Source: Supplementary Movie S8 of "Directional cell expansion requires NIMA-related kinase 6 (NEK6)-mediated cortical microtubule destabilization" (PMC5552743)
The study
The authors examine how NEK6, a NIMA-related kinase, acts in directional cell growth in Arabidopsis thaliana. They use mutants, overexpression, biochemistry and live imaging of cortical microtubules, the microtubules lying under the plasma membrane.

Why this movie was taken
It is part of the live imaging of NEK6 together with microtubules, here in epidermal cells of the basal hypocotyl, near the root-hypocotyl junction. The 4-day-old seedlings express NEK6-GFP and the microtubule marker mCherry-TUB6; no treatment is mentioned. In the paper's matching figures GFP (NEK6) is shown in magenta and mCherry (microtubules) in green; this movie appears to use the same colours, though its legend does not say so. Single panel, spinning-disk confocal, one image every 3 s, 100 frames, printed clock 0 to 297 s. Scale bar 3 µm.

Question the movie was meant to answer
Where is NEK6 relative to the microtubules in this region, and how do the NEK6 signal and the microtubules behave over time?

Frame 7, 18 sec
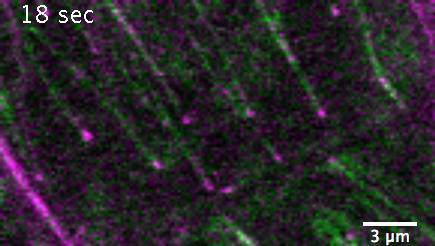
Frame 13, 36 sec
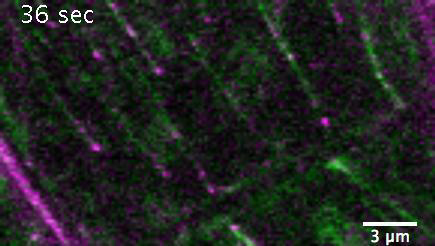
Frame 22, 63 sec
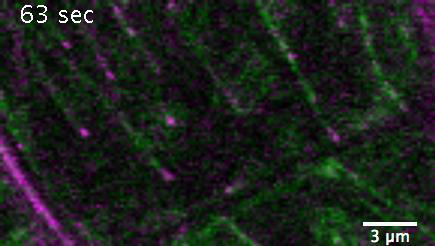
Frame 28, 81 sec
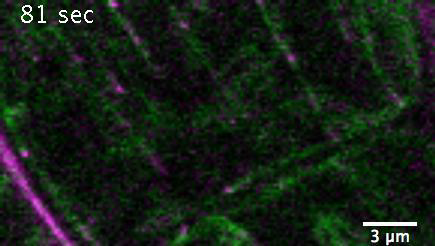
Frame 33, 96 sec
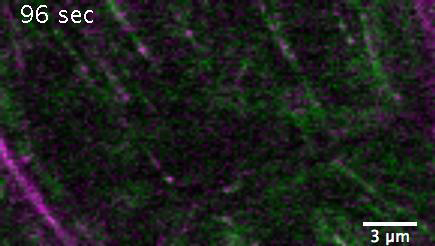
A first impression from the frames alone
A NEK6 shaft spot keeps one position for minutes while the microtubule beyond it is lost and then regrown from it. Seen: a NEK6 spot recurs at nearly the same place on this shaft early (for example 6 and 63 s) and stays fixed from about 81 to 246 s. Filament beyond it shortens back to it by about 162 s, waits about 80 s, then an end leaves it and by 285 s lies about 2 µm ahead with a bright punctum. Known: repaired lattice islands and bundle partners can stop shrinkage and favour rescue in other systems. Inference: the spot could mark a local rescue or anchoring site, opposite to what a simple depolymerizing kinase suggests, or it could be the end of a second bundled microtubule.

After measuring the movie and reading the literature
Fixed kinase spot outlasts its microtubule's far part
On one microtubule near the base of a seedling stem, a spot of the kinase NEK6 stayed put while the part beyond it vanished and regrew about 70 seconds later, but three other shrinking microtubules in the movie did not stop at such spots, so the match may be chance.

The event is real, but it is one event, and the counts speak against a general rule. Of four shrinkages tracked in this movie, only the one reported ended within 8 px (0.4 µm) of a NEK6 spot that was there before.

Near the base of the Arabidopsis hypocotyl, microtubules are sparse and NEK6 rides on growing as well as shrinking ends. A kymograph along the reported shaft confirms the sequence. The spot keeps one position to within about 0.1 µm from the first frame to about frame 91. An end carrying NEK6 grows beyond it to the cell border and pauses; the outer filament is lost in two steps by 162 s. After about 70 s a new end moves out at about 2.8 µm/min with its own NEK6, while the old spot remains. Drift is absent and neighbours stay visible.

Is the spot the end of a bundled partner? Tubulin falls ahead of the spot and at it, but not just behind it. The same measurement shows a clear fall behind the stop on shaft A when a filament there shrinks away (32.7 to 15.4), so it can detect such a case. It can also miss one: at a later loss on shaft A there was no fall, while other ends were growing in. Tubulin also forms a hump around the reported spot, bundles lie nearby, and NEK6 can sit on a paused end for about 150 s. A short overlap remains possible.

Does the spot stop or restart the filament? The waiting edge lay about 0.4 µm beyond it. Tubulin beside the spot dipped in frames 72-77 as if the end slipped behind it, but this is only suggestive once autocorrelation is allowed for (p = 0.11). A random stop would lie within 8 px of a clear spot 39% of the time, or 14% for the brightest. In Movie S6, in another tissue setting, one shrinking end stopped at an old spot and one passed two. None of the four other movies showed the full sequence.

The source paper reports lattice particles and end labelling; its Figs. 5, 8 and S3 show no stop or regrowth tied to a spot. Rescue favoured by plant bundling proteins is known in vitro. What is new is the single history of a fixed NEK6 spot through loss and regrowth. Cause and mechanism are untested; many events and time-lapse of kinase-dead NEK6 would be needed.

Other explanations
1. The spot is the paused end or overlap of a second bundled microtubule: about 30%. For: a tubulin hump around the spot (73 vs 40 ahead and 40 far behind, frames 1-10; 44 vs 28 vs 32, frames 33-44); NEK6 sits on a paused end for about 150 s on shaft B; shaft A is a clear bundle. Against: a hump, not a step, and no drop behind the spot. But that test can miss: on shaft A at frame 66 the distal part went without a drop behind (35.2 to 43.6), while other ends were growing in. So this rival stays open.
2. NEK6, or a stabilizer with it, holds and rescues the end: about 10%. For: order in time and place on 1 event; 1 S6 end stopped at a spot. Against: 3 of 4 shrinkages here did not stop at earlier spots; an S6 end passed two; the possible dip behind the spot.
3. Focus or registration artefact: about 5%. Against: no drift, neighbours stay visible, loss and regrowth travel along the shaft.

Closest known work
PMC5552743 (opened), the source: the lattice particles and end labelling are the same; what is left as new is one fixed spot followed through loss and regrowth of the filament beyond it.
PMC3578873 (opened passages), nearest on mechanism: plant MAP65-1/4 bundling in vitro limits depolymerization and raises rescue; different protein, no fixed spot in a cell.
PMC7280784 (abstract only): CLASP repair and tubulin islands that inhibit disassembly and promote rescue.
PMC3260198 (abstract only): GTP-analogue islands cause rescues in vitro.
PMC13714603 (opened by keyword): Arabidopsis NEK genetics; no match for rescue or shrinking.

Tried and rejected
Drift, repeated frames and defocus. A clean tubulin step at the spot: not found, only a hump. Shaft A as a repeat: its early peaks do not match its 85 px stop, and its second loss falls back to a shared bundle edge. The dip as firm evidence that the end slipped behind the spot: lost after allowing for autocorrelation (p = 0.11). The regrowth speed from NEK6 peaks (3.7 µm/min): contaminated by the fixed spot. Step fits near 110-125 px in frames with two steps: not used as the end position.

